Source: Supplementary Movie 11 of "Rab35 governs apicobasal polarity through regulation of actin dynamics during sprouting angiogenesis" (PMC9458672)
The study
The authors ask what the small GTPase Rab35 does in human umbilical vein endothelial cells (HUVECs) and in zebrafish vessels, and which partner proteins it works with. One candidate partner is DENNd1c, a Rab35 exchange factor reported by others to bind actin.

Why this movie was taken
To follow where Rab35 goes in a live cell in flat (2D) culture. The cell expresses GFP-Rab35, TagRFP-DENNd1c and mito-LAMA, a GFP-binding nanobody targeted to mitochondria. The tool is designed to hold GFP-tagged protein at mitochondria until the drug trimethoprim (TMP) is added, which switches off binding. By the tags, green should be GFP-Rab35 and red TagRFP-DENNd1c (colours are not stated); yellow is overlap. Single merged panel. The printed clock runs from 0 to 505 sec over 102 frames, about 5 s apart; '+TMP' is printed once the drug is present. The exact time of addition and the scale are not given.

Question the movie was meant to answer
How are Rab35 and DENNd1c distributed in the cell before and after TMP, and does either distribution change over time?

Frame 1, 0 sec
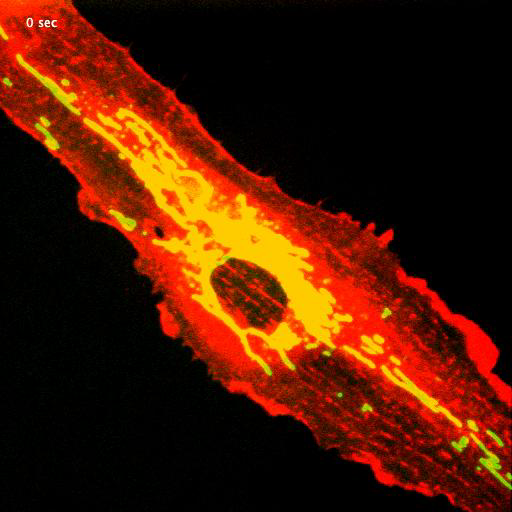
This endothelial cell is holding its GFP-Rab35 captive on mitochondria. Rab35 is a membrane-anchored GTPase that, in other cells, works at the plasma membrane and on endosomes, where it guides recycling and influences actin. Exchange factors such as DENNd1c switch it on by promoting replacement of GDP with GTP. Here mito-LAMA captures the GFP tag, and TMP should break that grip, testing where freed Rab35 goes and whether DENNd1c's location depends on it.

No TMP label is present, and Rab35 outlines threadlike mitochondria, packed around the nucleus and strung along the cell's long axis, with little detectable at the cell edge. The trap therefore appears to be working. DENNd1c instead fills the cytoplasm, is strong along the cell border and its small protrusions, and marks parallel streaks along the cell's length, including across the nuclear area. These streaks are probably actin stress fibres above or below the nucleus, consistent with reported actin binding, although actin is not labelled.

Rab35 and DENNd1c overlap on the perinuclear mitochondria, but that does not prove recruitment: the signal is saturated there and the cytoplasm is rich in DENNd1c. Mitochondria in the thin periphery show relatively more Rab35, so much of DENNd1c evidently remains elsewhere while Rab35 is trapped.

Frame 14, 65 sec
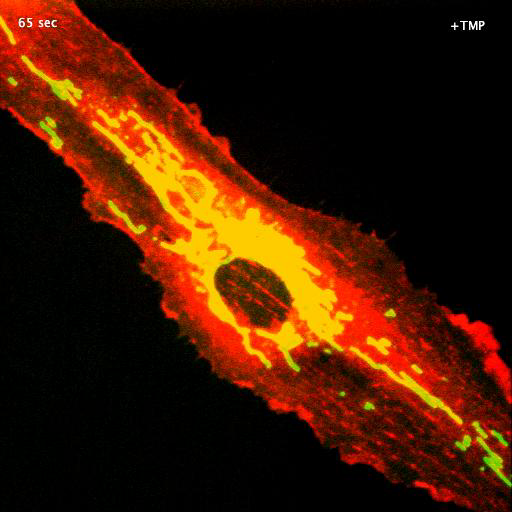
Rab35 is still largely held on mitochondria, although the TMP label came on between clock 50 and 55 sec. The drug must enter the cell and loosen the nanobody before Rab35 can diffuse away, so a short lag is expected. Rab35 still sharply outlines the perinuclear network and the isolated peripheral mitochondria, which shift and bend only slightly. The first hint of release is over the nucleus, where Rab35 haze is just rising above its pre-drug level. In the thin lamella Rab35 has barely changed; what makes that region look different is DENNd1c, which has dropped there by about a quarter since the first seconds.

That DENNd1c loss was under way before the TMP label, and so was the remodelling of the cell border. The broad, DENNd1c-rich lobe on one flank narrows and breaks into ragged folds, and the rim and projections nearby thin out. Both are therefore probably ordinary actin-driven ruffle turnover with some bleaching, not a response to freed Rab35. DENNd1c stays on the streaks across the nuclear area, fitting a more stable actin-associated pool.

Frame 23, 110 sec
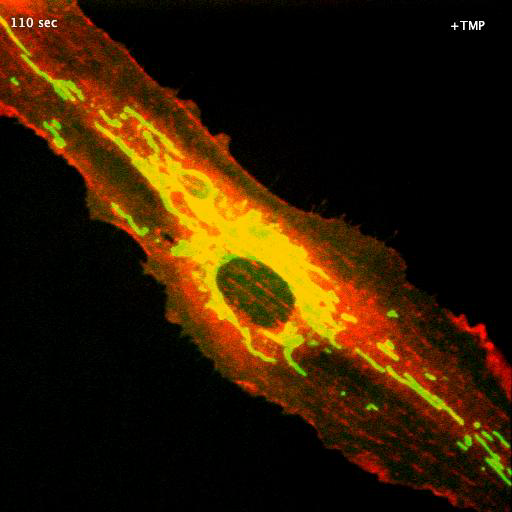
Rab35 is now leaking off the mitochondria into the rest of the cell, as expected if TMP is loosening the nanobody's grip. Its haze climbs steadily from about clock 65-70 sec. Over the nucleus it is now nearly twice its pre-drug level, while in the thin lamella it is up by about half, so release is real and does not merely look so because DENNd1c dims. The haze probably mixes soluble Rab35, perhaps carried by the chaperone GDI, with Rab35 on plasma membrane. The faster rise over the nucleus would fit soluble protein spreading through the thicker cell body or into the nucleus. Release is far from complete: peripheral mitochondria remain sharply outlined, and no distinct Rab35-rich edge has formed.

DENNd1c fades everywhere, but not equally: since 65 sec it loses about a quarter over the nucleus and over 40% in the lamella below the nucleus. Bleaching alone should dim all regions by the same fraction, so local actin turnover, thinning or focus probably adds to it. DENNd1c still marks the streaks over the nucleus and the ruffling flank, where Rab35 is not enriched, so these pools have not visibly followed Rab35.

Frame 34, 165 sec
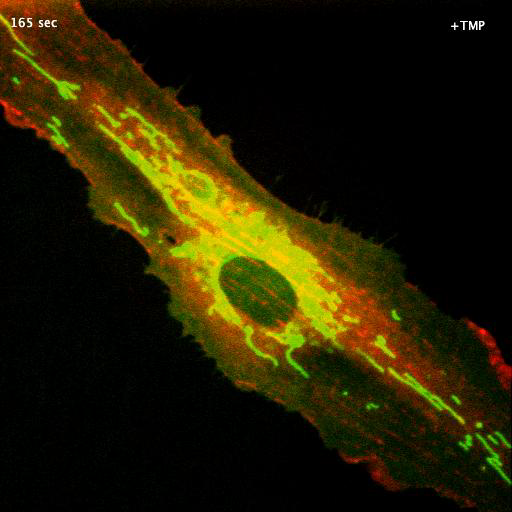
Rab35 keeps escaping from the mitochondria and spreading through the cell, gradually and without a burst. Its haze strengthens over the nuclear area and in the thin flank lobes, and it now shows in their serrated margins and fine projections. Such membrane-rich, cytoplasm-poor sites suggest that some freed Rab35 is reaching the plasma membrane, though soluble protein could contribute. Mitochondria remain sharply outlined, so a large pool is still bound.

DENNd1c continues to fade throughout the cell, and still unevenly: the lamella below the nucleus loses about half in this interval, against some 30% over the nucleus and toward the opposite end. Bleaching probably acts everywhere, with local loss added in that lamella. The perinuclear mitochondria now read mainly as Rab35. Since Rab35 is still there, this gives no sign that it holds DENNd1c on mitochondria; much of the earlier overlap was probably cytoplasmic DENNd1c. Its streaks now stand out, running from over the nucleus across the neighbouring mitochondria, as actin cables above or below them would.

DENNd1c also persists in ruffling folds on both flanks, including one that broadens along the lamella near the far end of the cell. Rab35 is not visibly concentrated there, so the two proteins still favour different places.

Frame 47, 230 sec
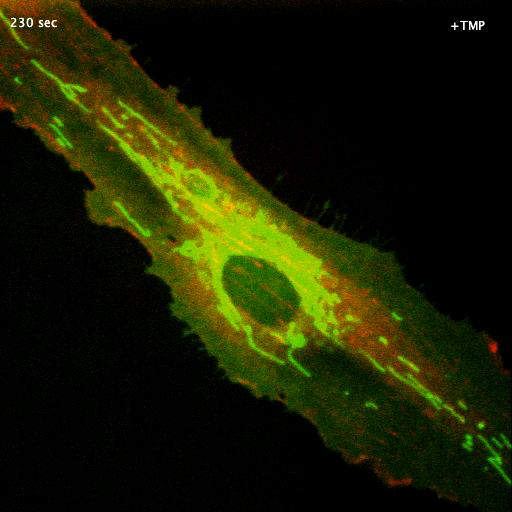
Rab35 continues to redistribute from mitochondria to the rest of the cell, still as a slow leak rather than a wholesale release. It strengthens in the thin lobes on both flanks, but over the nucleus it levels off from about clock 200 sec, as if that compartment fills first. Several isolated mitochondria look thinner and less intense, as expected if they are supplying the freed pool. Rab35 also shows more clearly in the hair-like projections beyond the concave flank. These filopodia or retraction fibres hold little cytoplasm, so this strengthens the case that some Rab35 has reached the plasma membrane, yet no concentrated Rab35 rim forms.

DENNd1c loses its brightest edge sites: the ruffle near the far end of the cell shrinks to a small remnant, and the others thin. This local loss outpaces the general fading, so the ruffles are probably collapsing as actin turns over. Rab35 appears evenly in the lamella left behind. A DENNd1c-marked fold on the opposite flank carries roughly a fifth more Rab35 than the border beside it, which folded, thicker membrane could explain. DENNd1c's streaks over the nucleus dim but stay in place, giving no sign that freed Rab35 relocates it.

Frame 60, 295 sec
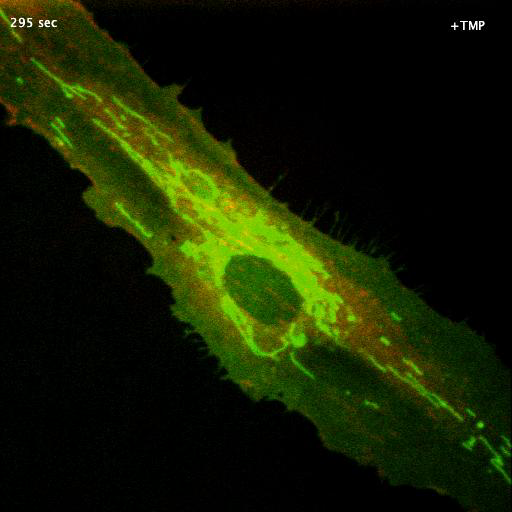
Rab35 keeps leaking slowly off the mitochondria, and the thin cytoplasm on both flanks now reads mostly as Rab35. Its lamellar signal rises only about a tenth in this interval, and over the nucleus it no longer rises, so much of the shift in appearance comes from DENNd1c fading. About four minutes after the TMP label, mitochondria are still sharply outlined, meaning much Rab35 remains bound or is being recaptured. Freed Rab35 forms no concentrated rim.

The concave flank pulls back slightly near its broad lobe, and fine Rab35-bearing projections show farther along it. These are probably membrane retraction fibres, although new filopodia are possible. DENNd1c's ruffle near the far end of the cell disappears between about clock 250 and 280 sec, and Rab35 does not accumulate in its place; a DENNd1c-marked ruffle still edges the flank toward the opposite end. DENNd1c persists in the perinuclear cytoplasm and in fainter streaks over the nucleus.

Below the nucleus, a rounded mitochondrion puts out a thin tubule that meets the side of its elongated neighbour, closing a loop by about 280 sec. Over the next 15 sec the rod that had hung from the same rounded mitochondrion comes away from it. The first could be fusion or contact, and the second fission or a change of focus.

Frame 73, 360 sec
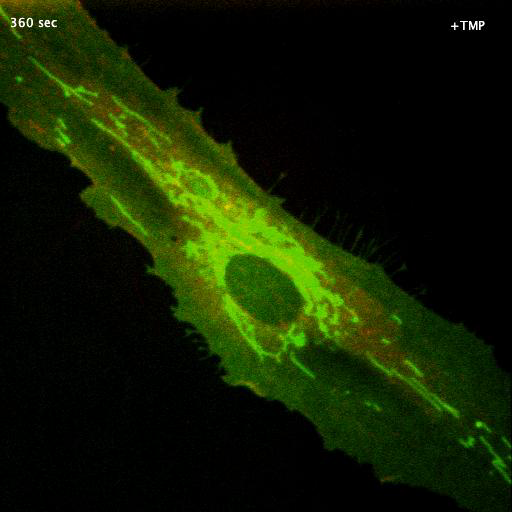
The cell still has a large Rab35 pool on its mitochondria some five minutes after the TMP label. Freed Rab35 is close to level: the lamella gains very little in this interval, and the haze over the nucleus begins to decline. Perinuclear tubules that were merged by saturation are now easier to tell apart, consistent with Rab35 loss, though bleaching or mitochondrial movement could contribute.

DENNd1c's streaks over the nucleus fade almost to background without relocating, so bleaching, a focus shift or cable turnover fits better than recruitment by Rab35. The cell keeps remodelling its border: one flank loses its DENNd1c-marked ruffle by about clock 350 sec and spreads into a smooth, Rab35-containing lobe. Beside the lower lamella a small DENNd1c-rich edge forms from about 330 sec, and here Rab35 is enriched too, about 30% above the neighbouring border. This is the clearest place so far where the two proteins coincide; joint recruitment to a new ruffle is possible, but folded membrane and extra thickness could also raise both. The concave flank retreats slightly, exposing longer projections, which strengthens the case for retraction fibres.

The mitochondrial loop below the nucleus opens by about 330 sec and nearly closes again by 360, so its earlier closure was probably contact, not lasting fusion.

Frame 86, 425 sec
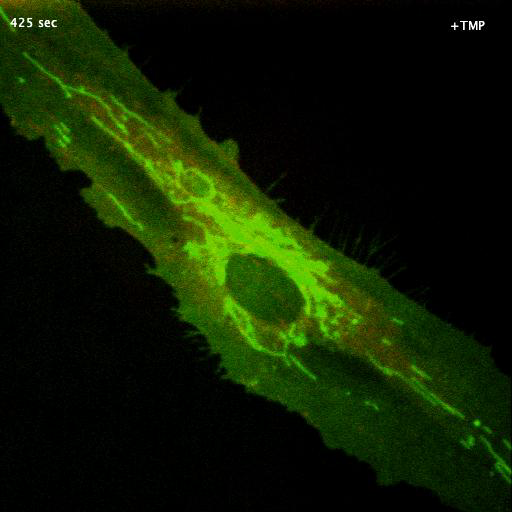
Rab35 release has levelled off in the lamella, which gains almost nothing further, and the haze over the nucleus falls by about a tenth. Mitochondria remain sharply outlined more than six minutes after the TMP label. A persistent bound pool could reflect incomplete TMP competition, recapture by abundant mito-LAMA, or both; this movie cannot separate them. Freed Rab35 still forms no continuous rim.

The cell's border stays active locally. A pointed projection on the flank above the nucleus swells into a blunt lobe, mainly between about clock 390 and 415 sec, and Rab35 fills it without marked DENNd1c enrichment. The small DENNd1c-rich edge below the nucleus is strongest near 370-390 sec, then breaks up. Rab35 follows the same course, reaching about twice the lamellar level at its brightest point. The shared rise and fall fits a transient ruffle holding both proteins, although piled-up membrane would also brighten Rab35 there. Elsewhere DENNd1c is a weak perinuclear haze, with no relocation toward Rab35.

Mitochondria keep rearranging: below the nucleus, the loop's tubule now meets the separate rod, and toward the upper end of the cell short segments line up into one long tubule. Fusion is possible, but contact or overlap would look the same.

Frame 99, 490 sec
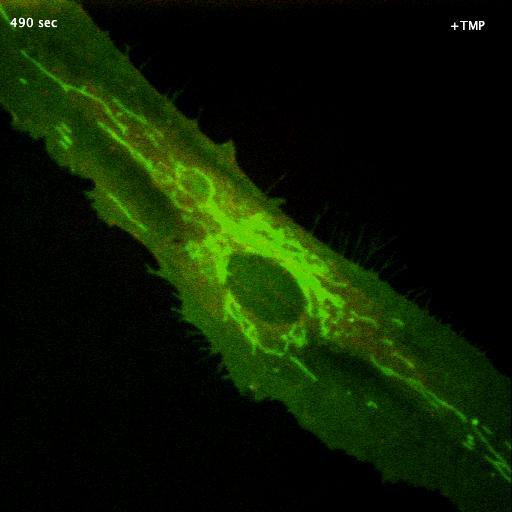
The cell keeps much of its Rab35 on mitochondria more than seven minutes after the TMP label, so release is incomplete within this movie. Rab35 remains spread through the lamella at a steady level, and over the nucleus, with no concentrated rim. DENNd1c persists mainly as a weak haze beside the nucleus. The remnant of the edge patch below the nucleus still holds a little of both proteins but keeps shrinking, so nothing here shows that either protein relocates the other.

Parts of both flanks now withdraw slightly. The blunt lobe above the nucleus narrows back to a point, mostly by about clock 460 sec, and nearby border bumps shrink to fine Rab35-bearing hairs, probably retraction fibres. The lobe's growth was therefore a brief protrusion cycle.

Mitochondria keep moving: one extends a thin tubule away from the perinuclear cluster, mainly from about 445 sec. Below the nucleus, the loop's tubule and the rod touch and part more than once, favouring contact over lasting fusion.

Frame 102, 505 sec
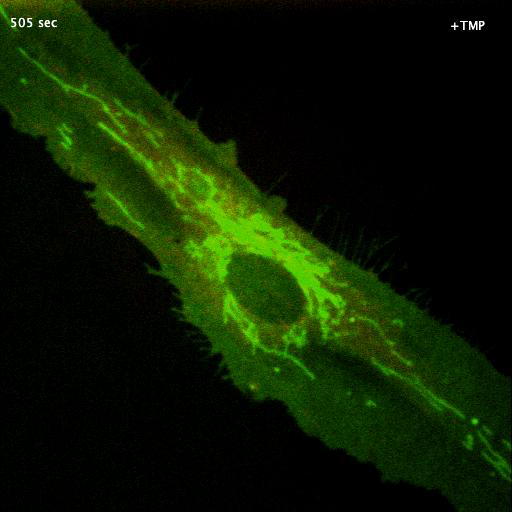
The cell ends the movie with Rab35 split between two pools: one still held on mitochondria, and one freed and spread through the lamella, border hairs and nuclear area. Neither changes detectably in these last 15 seconds, which supports a near-plateau about seven and a half minutes after the TMP label. DENNd1c stays a weak perinuclear haze, so Rab35's release has not visibly relocated it, although its fading could hide a small shift.

Two compact Rab35 spots do brighten in the lamella below the nucleus, one near the border where the earlier edge patch stood and one deeper in, each reaching about twice its surroundings. The border spot also holds DENNd1c. They could be endosomes or membrane folds gathering freed Rab35, or mitochondrial fragments coming into focus; no endosome marker is present to decide.

The flank above the nucleus starts pushing out again. A small pointed bump swells into a rounded lobe, mainly after clock 495 sec, and Rab35 fills it without a rim, as expected if local actin-driven protrusion cycles continue.

Mitochondria stay mobile. The tubule beyond the perinuclear cluster now arcs toward short segments, nearly forming one chain. Below the nucleus, the rod rejoins the loop's tubule as a continuous line by about 500 sec, with fusion or renewed contact both possible.

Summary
This endothelial cell starts with GFP-Rab35 trapped on mitochondria by mito-LAMA, while DENNd1c occupies cytoplasm, border ruffles and streaks that are probably actin stress fibres. The TMP label appears between 50 and 55 sec. Rab35 haze begins rising at 65 to 70 sec. Over the nucleus it is half-way to its maximum by about 105 sec and level from about 200 sec; in the lamella it is half-way by about 145 sec and nearly level by 300 to 360 sec. Rab35 also reaches flank lobes and fine projections. Mitochondria remain sharply outlined at 505 sec, so release is incomplete, through residual binding, recapture or both. Freed Rab35 forms no continuous rim, but it is enriched in one transient DENNd1c-rich edge and, in the last 15 sec, in two compact spots.

DENNd1c fades everywhere, probably largely by bleaching, but the lamella below the nucleus loses it faster than the area over the nucleus, so local loss is likely too. The ruffle near the far end vanishes by about 280 sec, another on the opposite-end flank by about 350 sec, and the nuclear streaks nearly disappear by 360 sec. The border keeps protruding and withdrawing, the cell's visible footprint shrinking by about a tenth overall, with ruffling already under way before the label. Mitochondria bend, extend and repeatedly meet and part, so each contact could be touching or fusion.

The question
The movie answers partly. For Rab35 the change is clear: at 0 sec it is on mitochondria with little at the edge, at 110 sec it is appearing in the cytoplasm, and at 295 to 505 sec it is shared between mitochondria and the rest of the cell. For DENNd1c, the 0 sec frame shows cytoplasm, border and streaks, with unresolved overlap on saturated perinuclear mitochondria. Later frames show mainly loss of signal, with one brief gathering, together with Rab35, at a small edge below the nucleus (about 330 to 440 sec). Faint mitochondrial outlines left in the DENNd1c signal are probably spillover from Rab35, since a similar imprint occurs in this study's mito-LAMA movie with an actin marker in place of DENNd1c. Trapped Rab35 evidently does not hold all DENNd1c on mitochondria, but partial recruitment or a small shift remains possible. Unsaturated separate channels, bleaching correction and a no-TMP control are needed.

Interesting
First, Rab35 haze over the nucleus rises sooner than in the lamella, to about two and a half times its starting level, then falls by about a fifth by 505 sec while the lamella stays level. It could be soluble, possibly unprenylated Rab35 inside or around the nucleus that is later bleached or passed to membrane, or membrane above and below it. The time course is clear; its location is uncertain. Z-stacks with a nuclear marker, and a prenylation-deficient mutant, would help.

Second, Rab35 and DENNd1c rise and fall together at the small edge below the nucleus, Rab35 peaking near twice the lamellar level at 380 to 390 sec, and a spot holding both brightens there at 490 to 505 sec. The early large ruffle near the far end, rich in DENNd1c, shows no such Rab35 enrichment. Freed Rab35 may join new ruffles, or folded membrane may brighten both proteins. A general membrane marker and an endosome marker would tell these apart.

Third, compact DENNd1c-rich ruffles give way to smoother lamella, and hair-like projections become conspicuous on the concave flank (0 versus 295 and 425 sec). In another movie of this study DENNd1c overlaps an actin marker in border ruffles, so ruffle loss probably reflects actin. Rab35 release could alter actin, but ruffle loss began before the label, and arriving Rab35 could simply reveal existing hairs. Confidence in a causal link is low. Test TMP without mito-LAMA, using independent actin and membrane markers.

